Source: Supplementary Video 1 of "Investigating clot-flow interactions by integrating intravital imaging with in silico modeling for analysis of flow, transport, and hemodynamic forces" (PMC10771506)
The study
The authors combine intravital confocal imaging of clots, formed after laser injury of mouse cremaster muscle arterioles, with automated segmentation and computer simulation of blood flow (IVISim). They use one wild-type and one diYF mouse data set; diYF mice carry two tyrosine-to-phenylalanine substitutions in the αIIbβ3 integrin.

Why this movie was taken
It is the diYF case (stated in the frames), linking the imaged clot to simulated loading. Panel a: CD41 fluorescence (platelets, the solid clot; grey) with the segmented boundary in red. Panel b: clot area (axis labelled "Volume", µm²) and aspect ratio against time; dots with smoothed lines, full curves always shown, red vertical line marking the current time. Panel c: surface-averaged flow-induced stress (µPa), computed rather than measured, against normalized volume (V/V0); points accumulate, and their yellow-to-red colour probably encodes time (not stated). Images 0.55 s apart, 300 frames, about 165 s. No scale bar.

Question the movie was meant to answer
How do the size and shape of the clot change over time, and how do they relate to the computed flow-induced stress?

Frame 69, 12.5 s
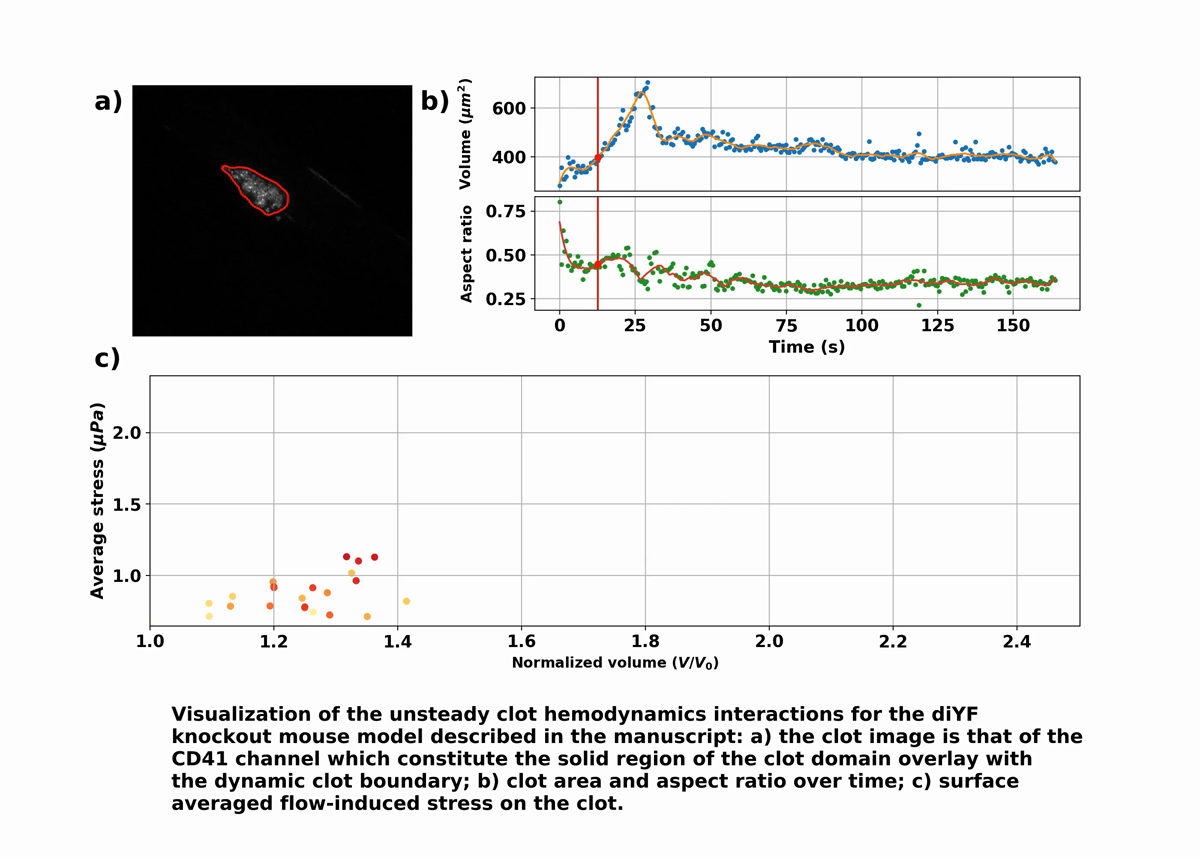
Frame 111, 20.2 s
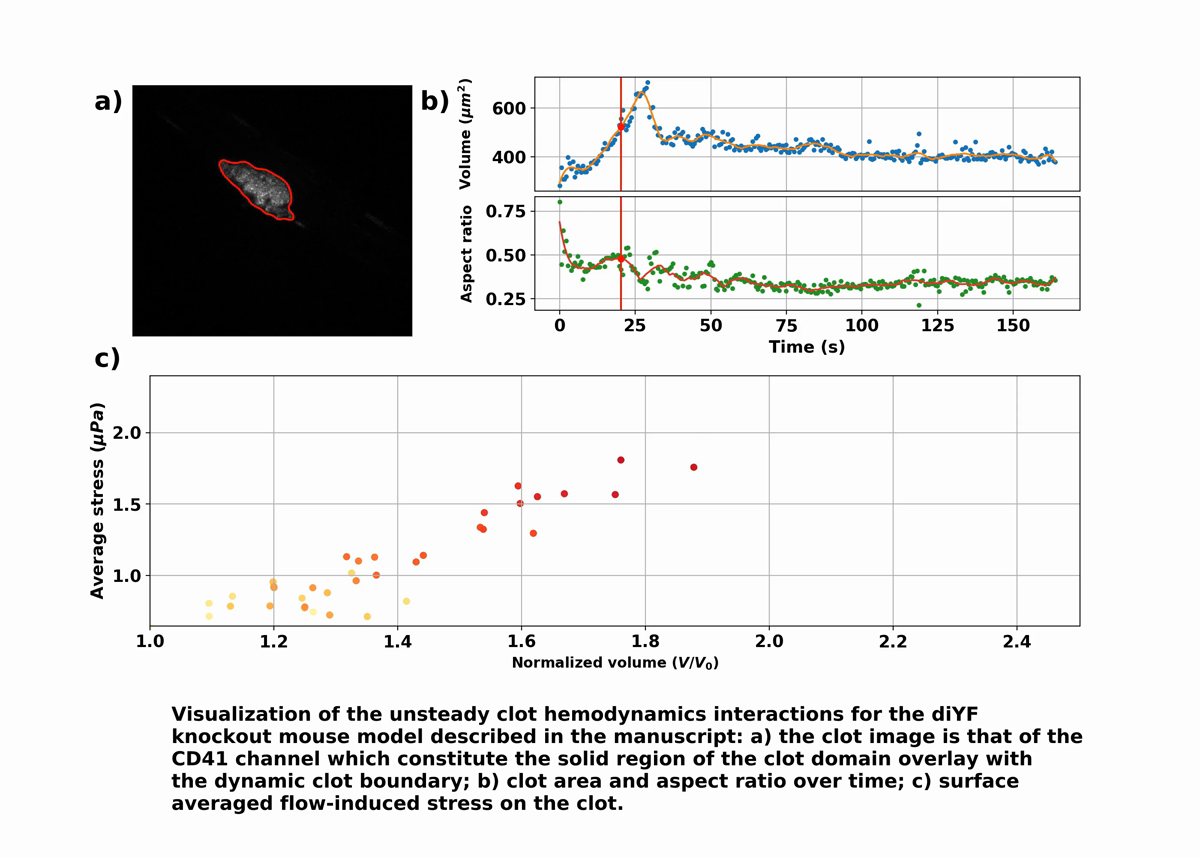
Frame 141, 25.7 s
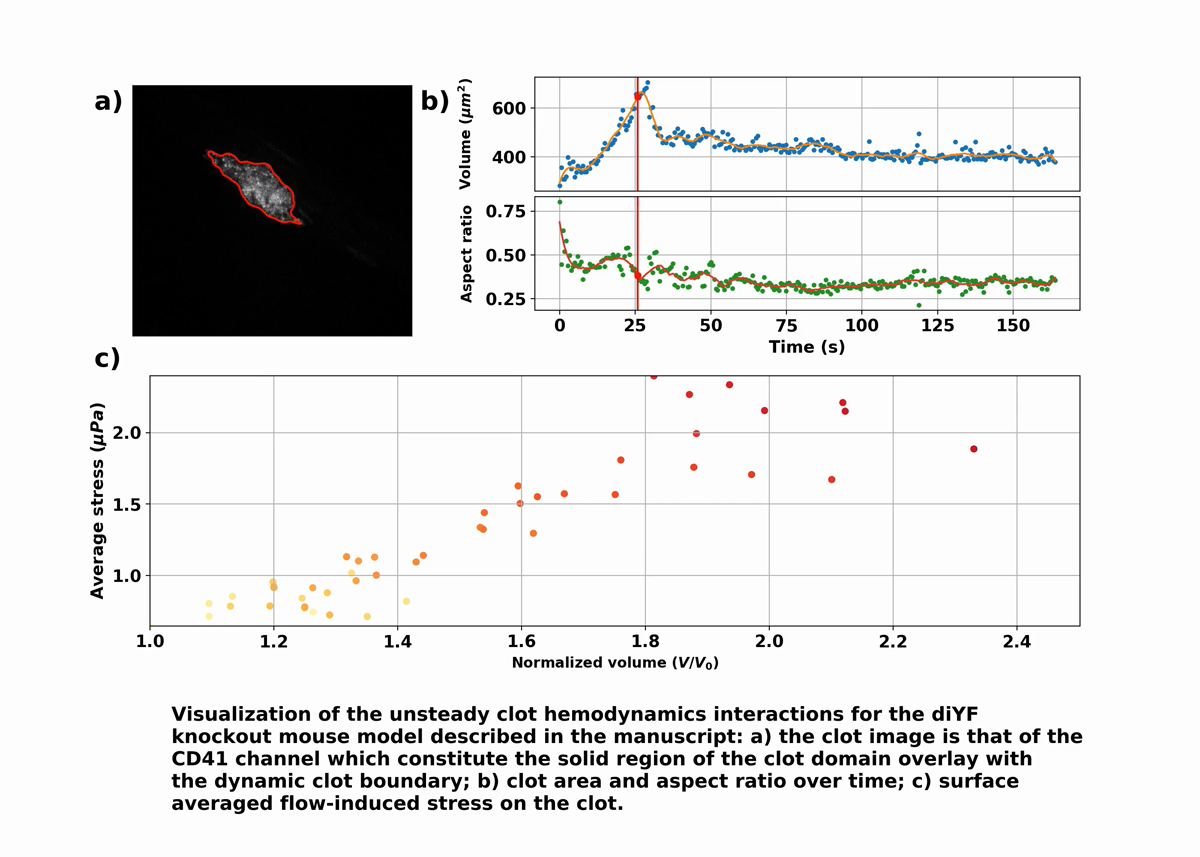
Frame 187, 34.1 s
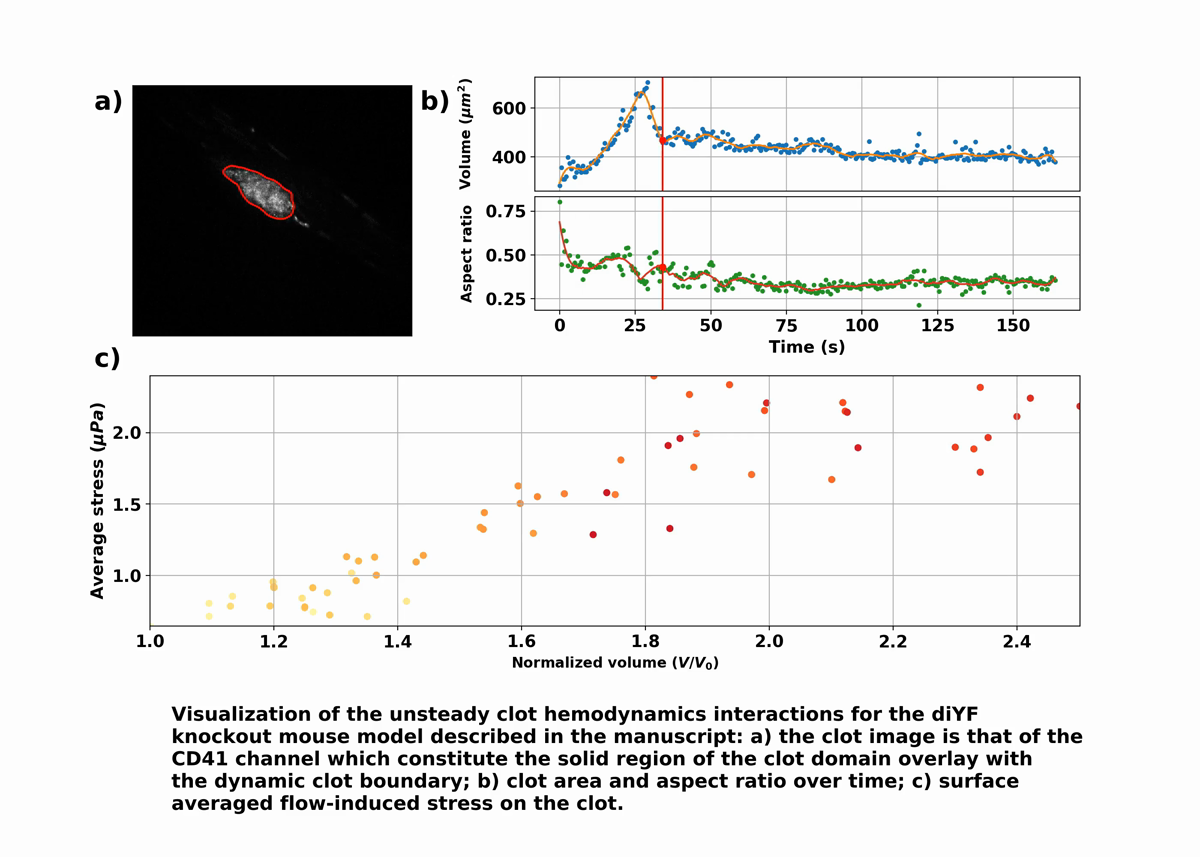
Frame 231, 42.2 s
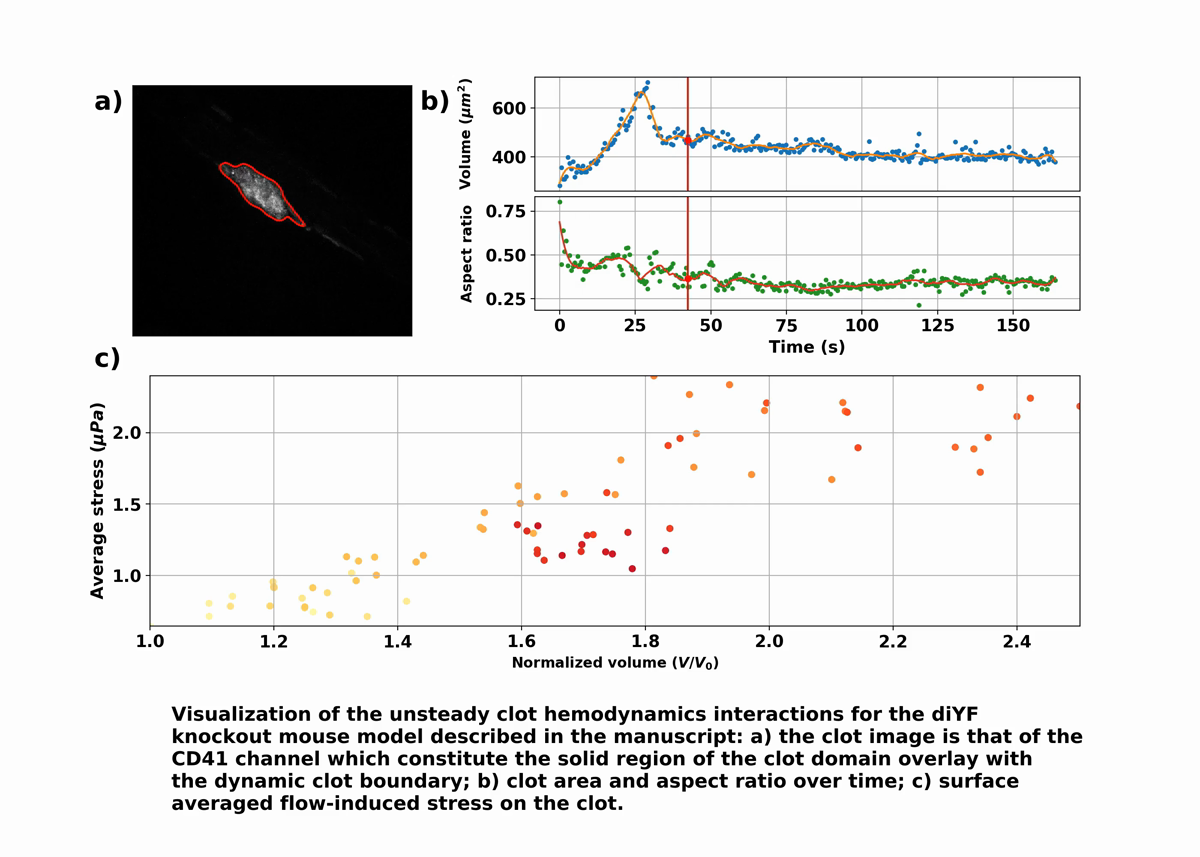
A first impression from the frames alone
One collapse strips the fringe while the platelet body beneath survives. Seen: the tapered end draws out into a long tail by 28.1 s, and by 32.7 s it is gone. Smoothed area falls from about 670 to 465 µm² by 34 s, while the grainy CD41 body stays in place and then holds for over two minutes. Inference: bond strength is graded, with a firm core and a weak margin, and the margin fails within seconds. Known: diYF blocks β3 tyrosine signalling needed for consolidation, but growth, shrinkage and stabilisation are also usual in non-occlusive thrombi, so one clot cannot assign the cause.

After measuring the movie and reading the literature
Mutant mouse clot sheds its loose outer layer
In one mouse carrying a platelet-signalling mutation, a growing clot lost about 30% of its visible area in roughly six seconds, from its tail and its flow-facing side, while the brighter body beneath stayed; the authors already report this as the clot breaking off under flow.

What could not be tested comes first. The movie has one optical plane at 0.55 s per image, no P-selectin channel, and one clot per genotype. Departing pieces, bond strength and a diYF cause are therefore untested.

What is seen is sound. In 1 of 1 diYF clot the outline falls from 3457 px at 29.0 s to 2235 px at 34.1 s. Areas at fixed brightness fall 28% at level 8 and 32% at level 20. Vanishing pixels go from grey 40 to 7 while kept pixels retain 96% of their signal, and body texture is as similar across the event as across a quiet interval. This is the only loss above 20% in 6 s in the movie; the wild-type clot has none. Fig S11 puts segmentation error near 10%, too small to explain it.

Three details change. The loss is stepwise: the tail goes between displayed images, returns once at 30.8 s, and the lumen-facing bulge thins until about 34.5 s. The lumen-facing side loses more than the tail. The survivor then slowly loses a further 15% of its area and about 21% of its signal.

Shedding of a loosely held shell is the best reading, about 75% likely. The P-selectin area rises, not falls, through the event. Some results do not help. Smoothed traction peaks about 3 s before the abrupt loss and is computed from the same outline. Median brightness inside the outline rises a little, as compaction or loss of a dim edge would both produce. A small upstream extension appears during the loss. Falling ADP-dependent cohesion, as simulated for wild-type laser injury, would look the same (PMC13004377).

No diYF effect can be claimed. The single wild-type clot keeps growing, but the wild-type mean across mice in Fig S7 falls from about 875 to 690 µm² after about 65 s, more gradually. Fragile diYF thrombi are known from carotid injury (PMC5576334).

The nearest paper is the source itself. It calls this drop embolisation, contrasts the sharp CD41 fall with the little-reduced P-selectin region, and plots it in Figs 1f, 4, 5 and 7. What remains is the order of steps and the tail/lumen-facing split, in one clot. The useful test is CD41 and P-selectin imaging in many clots of both genotypes.

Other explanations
1. Segmentation artefact, about 3%. Fixed-level areas and lost pixels (40 to 7) are against it. Fig S11 shows about 10% area change with segmentation settings, with outlines disagreeing visibly at the tail tip: too small for a 30% loss, but tail timing by outline alone is weak.
2. Focus, bleaching, drift or display scaling, about 2%. Kept pixels -4%, background steady, texture kept.
3. Compaction as the main cause, about 7%. For: median grey inside rises, P-selectin area rises. Against: summed signal falls with area, kept pixels do not brighten, diYF contraction is hindered in vitro.
4. Movement out of the single optical plane, about 13%. Cannot be excluded; body texture is unchanged.
5. Loss of agonist-dependent cohesion (ADP), platelets then carried away: same shedding, different cause; modelled for wild type in PMC13004377; not separable here.
6. Ordinary growth then shrinkage, irrespective of genotype: open. Wild-type mean area in Fig S7 falls from about 875 to 690 µm² between about 65 and 160 s, more gradually, though averaging hides abrupt single events.

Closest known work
Nearest: PMC10771506 (source, opened), the same clot and same event, named embolisation, with CD41 against P-selectin. Left as new: only the order of steps and where area is lost, in one clot.
PMC5576334 (opened): diYF thrombi in FeCl3-injured carotids are loose; about 7 of at least 100 µm washed away per mouse in 10 min, none in most wild types. Same mutation and instability; different vessel, injury and scale.
PMC13004377 (opened): growth, shrinkage and stabilisation are normal for non-occlusive thrombi; simulates shell loss with a confined core, fitted to wild-type laser injury in cremaster arterioles.
PMC10912926: tried, not in the open collection.

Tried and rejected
Threshold artefact: rejected (Fig S11). Focus, bleaching, drift: rejected. 'The tail is the main loss': rejected, the lumen-facing side lost more. 'One collapse': replaced by several steps within about 6 s. 'Holds for two minutes': replaced by slow further loss. A genotype contrast: not claimed, 1 clot each, and Fig S7 shows the wild-type mean also falls. Early 2 s falls at level 20 in both movies: set aside because outline and level 30 do not show them. Checks failed on an indexing error and gave no data.

